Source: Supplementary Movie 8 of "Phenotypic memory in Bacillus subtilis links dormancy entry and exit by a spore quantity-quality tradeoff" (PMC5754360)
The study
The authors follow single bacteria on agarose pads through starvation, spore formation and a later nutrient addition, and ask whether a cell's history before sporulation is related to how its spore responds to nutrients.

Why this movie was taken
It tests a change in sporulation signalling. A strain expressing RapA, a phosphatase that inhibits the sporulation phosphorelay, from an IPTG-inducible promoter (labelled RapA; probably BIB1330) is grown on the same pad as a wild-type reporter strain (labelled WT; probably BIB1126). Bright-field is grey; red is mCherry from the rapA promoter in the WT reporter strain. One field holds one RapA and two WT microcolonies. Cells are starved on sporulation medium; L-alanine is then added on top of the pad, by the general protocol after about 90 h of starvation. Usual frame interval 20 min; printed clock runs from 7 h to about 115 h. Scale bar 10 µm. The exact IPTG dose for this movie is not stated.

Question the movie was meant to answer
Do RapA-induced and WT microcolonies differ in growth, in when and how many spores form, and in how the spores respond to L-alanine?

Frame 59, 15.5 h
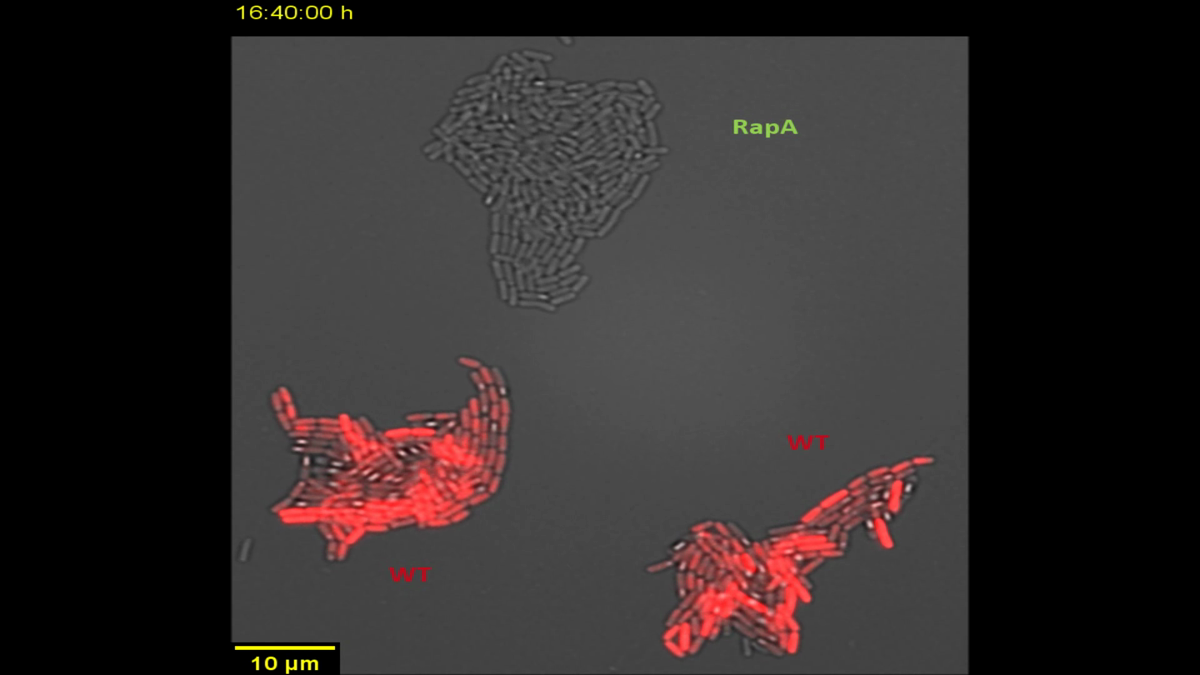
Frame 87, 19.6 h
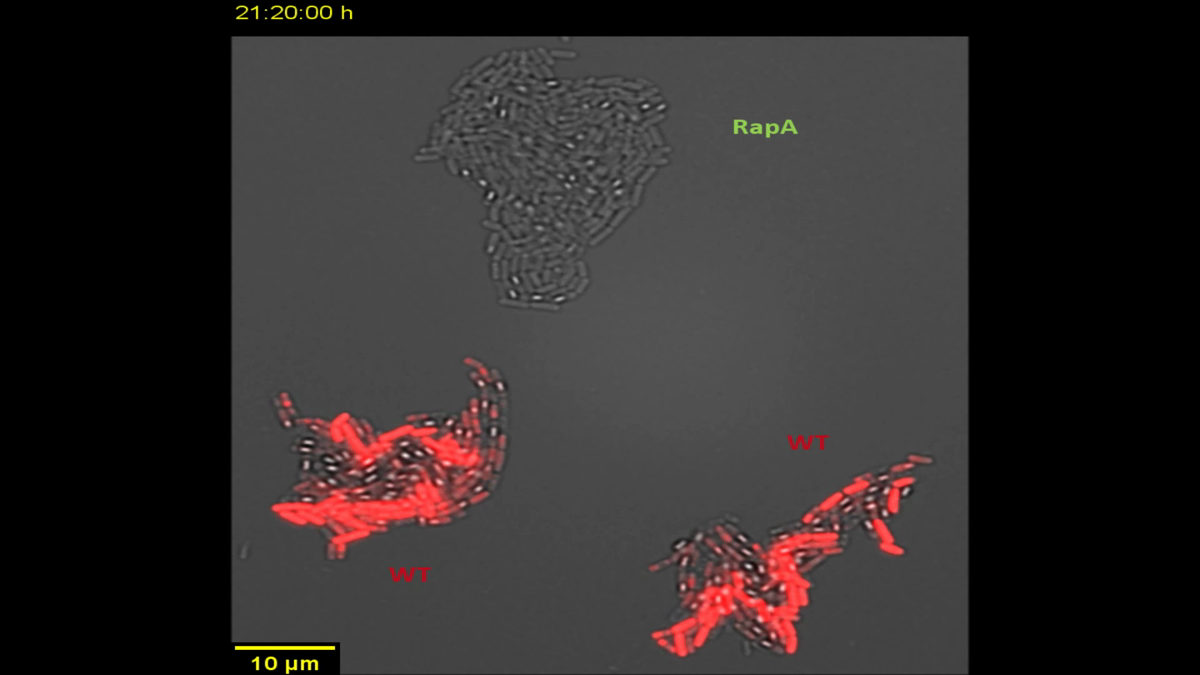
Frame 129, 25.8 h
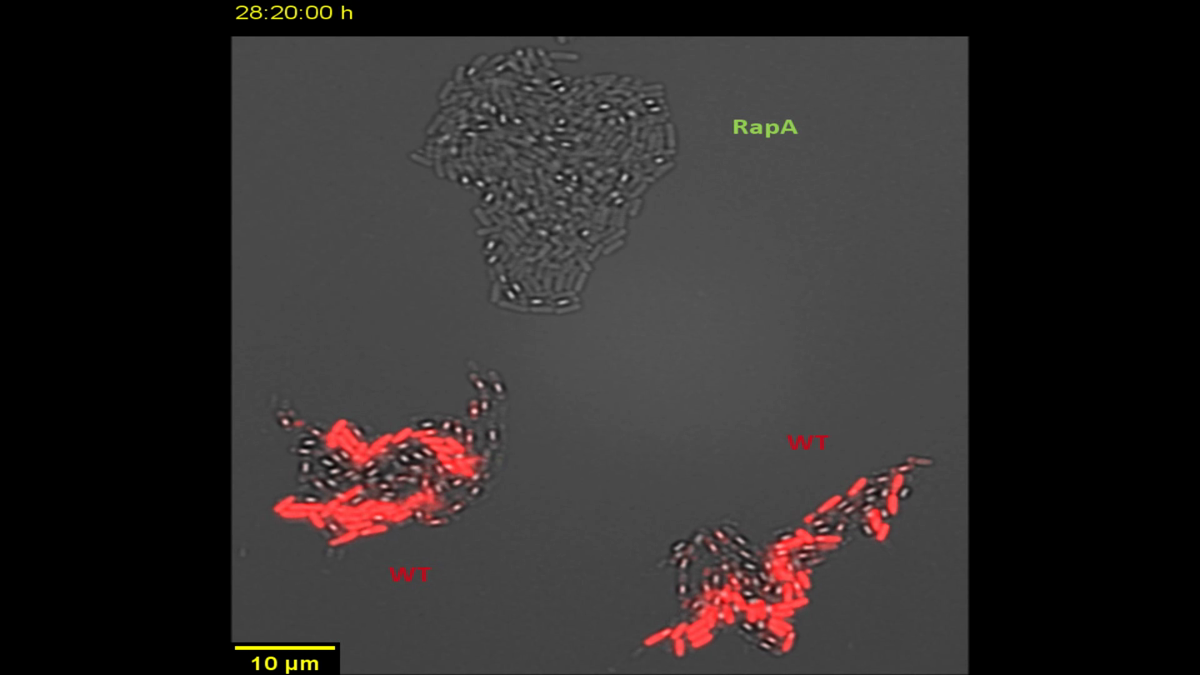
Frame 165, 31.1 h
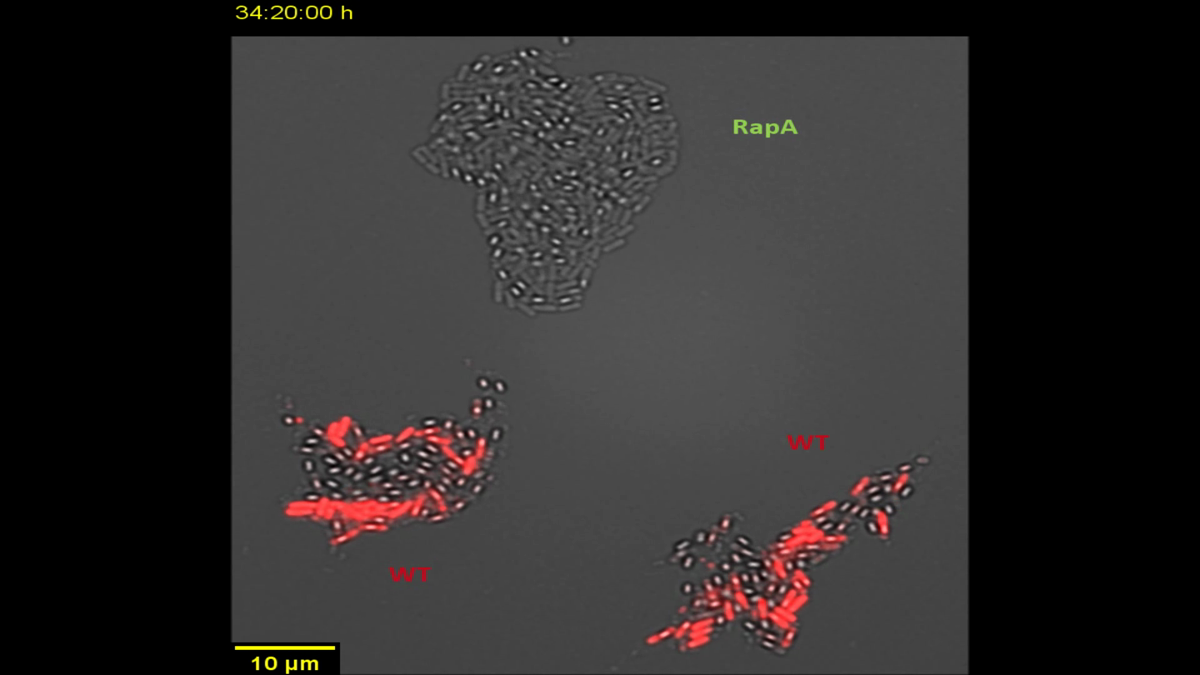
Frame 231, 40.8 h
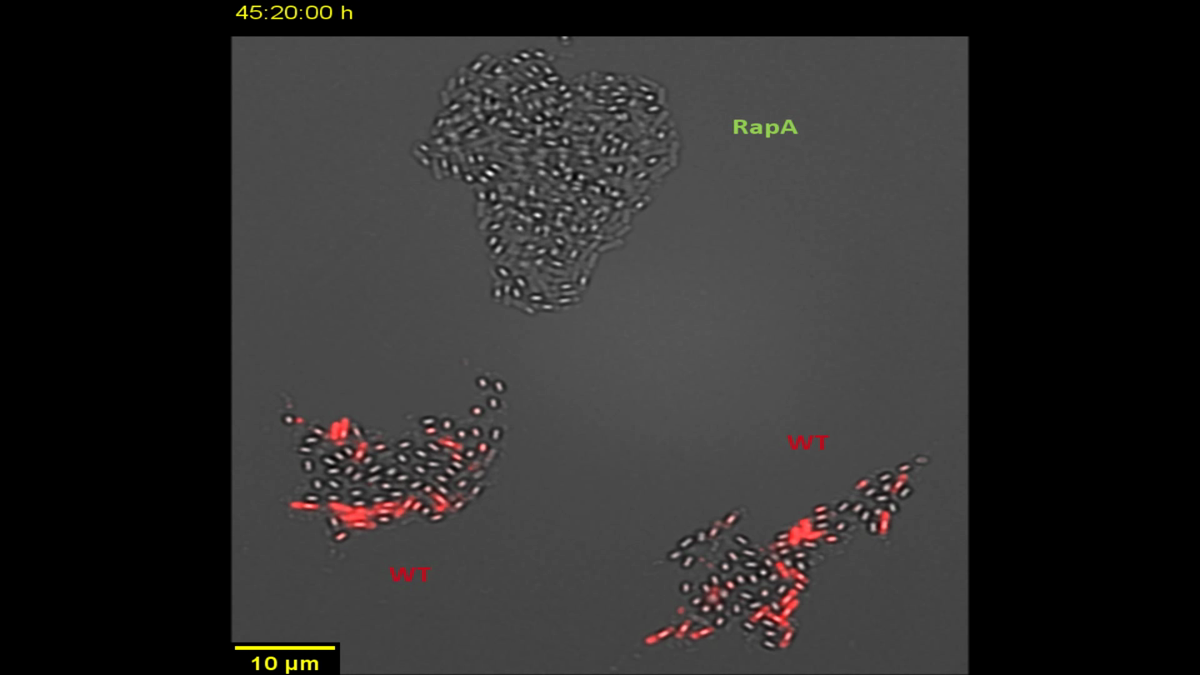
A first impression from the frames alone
Relatively early, low-mCherry WT spores germinate promptly but grow out late or not at all when isolated at an arm tip. Seen: cells at this tip hold refractile forespores by about 16:40-17:40 h, in the first part of the main WT wave, and their spores carry little or only modest mCherry. After L-alanine they lose refractility by about 94:20 h, like their relatives in the main body. At 108:00 h, when rods crowd the main body, they are still compact; a rod appears beside them only by about 109:00-112:00 h, and at least one or two stay compact and grey to the end. This runs against the notes' simple link between early sporulation and better revival. Inference: outgrowth may also depend on neighbours (shared metabolites, wall fragments, lysate or retained alanine) or on reserves that sporulation time does not capture. A few cells cannot separate these.

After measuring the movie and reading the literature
Tip spores behave like other same-age spores
Of four bacterial spores at the tip of a microcolony only one visibly regrew after L-alanine, but about the same share of equally old spores elsewhere in that colony were regrowing, so isolation is not needed to explain it, although a small benefit of crowding is not excluded.

The first reader saw WT spores at an arm tip germinate on time yet grow out late or never, and proposed that isolation matters. First, the limits: re-plating same-age spores alone or together cannot be done here; crowded spores were scored only to frame 685; and parts of the density test are not clean.

Seen: four spores sit apart from the left WT body. They form in the first wave, three with low mCherry and one intermediate, and grey at about 93-94 h like the rest. One of four grows out: already double-bodied at 101:20, a bent rod at 108:00, so the statement that all were compact at 108:00 is wrong. The other three stay compact as far as they can be followed.

They are not especially early: the 32nd, 53rd, 58th and 89th percentile of low-mCherry spores. In shuffled strips with ids hidden, 5 of 8 of the earliest spores in this colony were elongating by frame 685, 7 of 20 at onset 45-60, and 0 of 11 later. Leaving the tip out, 6 of 17 of the tips' age were elongating, against 1 of 3 tip spores of that age. Sparse and dense same-age spores did alike, 2 of 7 and 2 of 8, though such numbers have little power.

In this colony (12 of 39 elongating) formation time predicts outgrowth (p=0.0005) and neighbour number does not (p=0.60); this holds for all other scorings tried. Adding the second WT colony weakens the exclusion. My first joint result (density p=0.26) omitted one doubtful outgrower; restoring it gives p=0.10, the right colony alone gives p=0.05 for density, and dropping floor-limited onsets gives p=0.051. Onset stays significant in the joint fits but not in the right colony with that spore. So a small crowding benefit is not excluded.

Movie 2's 7 circled outgrowers have no more neighbours than 14 uncircled low-red spores. In Movie 1 the 8 outgrowers formed earlier than 27 other early spores (p=0.003); its weak density trend is confounded, since earlier spores lie in denser places (rho=-0.45).

The paper reports that most spores germinate, only a subset of early ones grows out (about 0.26), and outgrowers occur at centre and periphery. One of four is ordinary. Its Ald carry-over model (Fig. 8) could produce the gradient inside the early wave; that is inferred, as Ald is not imaged here. Supplementary figure legends and tables contain no density analysis. What is left as new is modest: the within-wave gradient in the movies scored. The nearest density-dependent case, B. cereus, concerns germination, which was normal here.

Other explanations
A) Neighbour help (shared metabolites, wall fragments, retained alanine), about 10-12%. For: the density coefficient is positive in nearly all fits; right WT colony alone, including 104, density p=0.05 and onset p=0.22 (5 of 32); both colonies without floor onsets, density p=0.051 (14 of 64); raw trends in Movie 1 (one of four radii, p=0.042) and the right colony (p=0.067); edge spore 68 beside the tip is also slow. Against: no effect in the colony where the claim was made (p=0.32-0.98), matched-age 2/7 vs 2/8, Movie 2 p=0.26-0.76, bootstrap intervals all include zero, and early spores lie in denser places (rho -0.45 Movie 1, -0.25 main).
B) Chance among four cells: about 80% as a contributor, overlapping the main explanation; 1 of 4 is close to the published rate.
C) Lower reserves not captured by time or mCherry: plausible for very early spores that stayed compact (3 of 8 in the left colony); untestable here.
D) Uneven L-alanine delivery, about 2%: tip greying is on time.
E) Artefact, focus or dead spores, about 3%: all four grey, T2 grows and divides.

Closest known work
PMC5754360 (opened): nearest, same experiment; already reports that only a subset of early spores revives, at both centre and periphery. Left over: the within-early-wave gradient and a neighbour-count test, both modest. PMC3607599 (opened, passages): single-spore B. subtilis imaging with heterogeneous germination and outgrowth and some failures; no sporulation history or neighbour test. PMC2712684 (opened, passages): B. cereus inosine germination depends on spore density via released alanine; different species and stage, and added alanine removes it. PMC12288470 (abstract only): re-examines peptidoglycan-fragment germination through PrkC; concerns germination, normal here.

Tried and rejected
Isolation at matched onset (Fisher p=1.0, n=15, low power). Density in Movie 2 at four radii (p 0.26-0.76). Greying vs neighbour number (rho 0.09, p=0.53, including failed greying calls). 
Results against my reading: (a) with outgrower 104 restored the joint density p falls from 0.26 to 0.10; (b) right colony alone with 104: density p=0.05, onset p=0.22; without 104: density p=0.22, onset p=0.009; (c) floor onsets dropped: density p=0.051; (d) Movie 1 density p=0.042 at 100 px, 0.067 at 140 px, 0.24 at the other two; (e) right-colony spores of the tips' age 0/12 compact only, but mostly peripheral and only clear cases scored; (f) edge spore 68 is early (49), sparse (6) and slow; (g) 3 of 8 very early left-colony spores were compact at 685, so onset is not sufficient. Tracker failures: greying 999, onset floor 29, onset 231 in Movie 1. RapA spores not used.

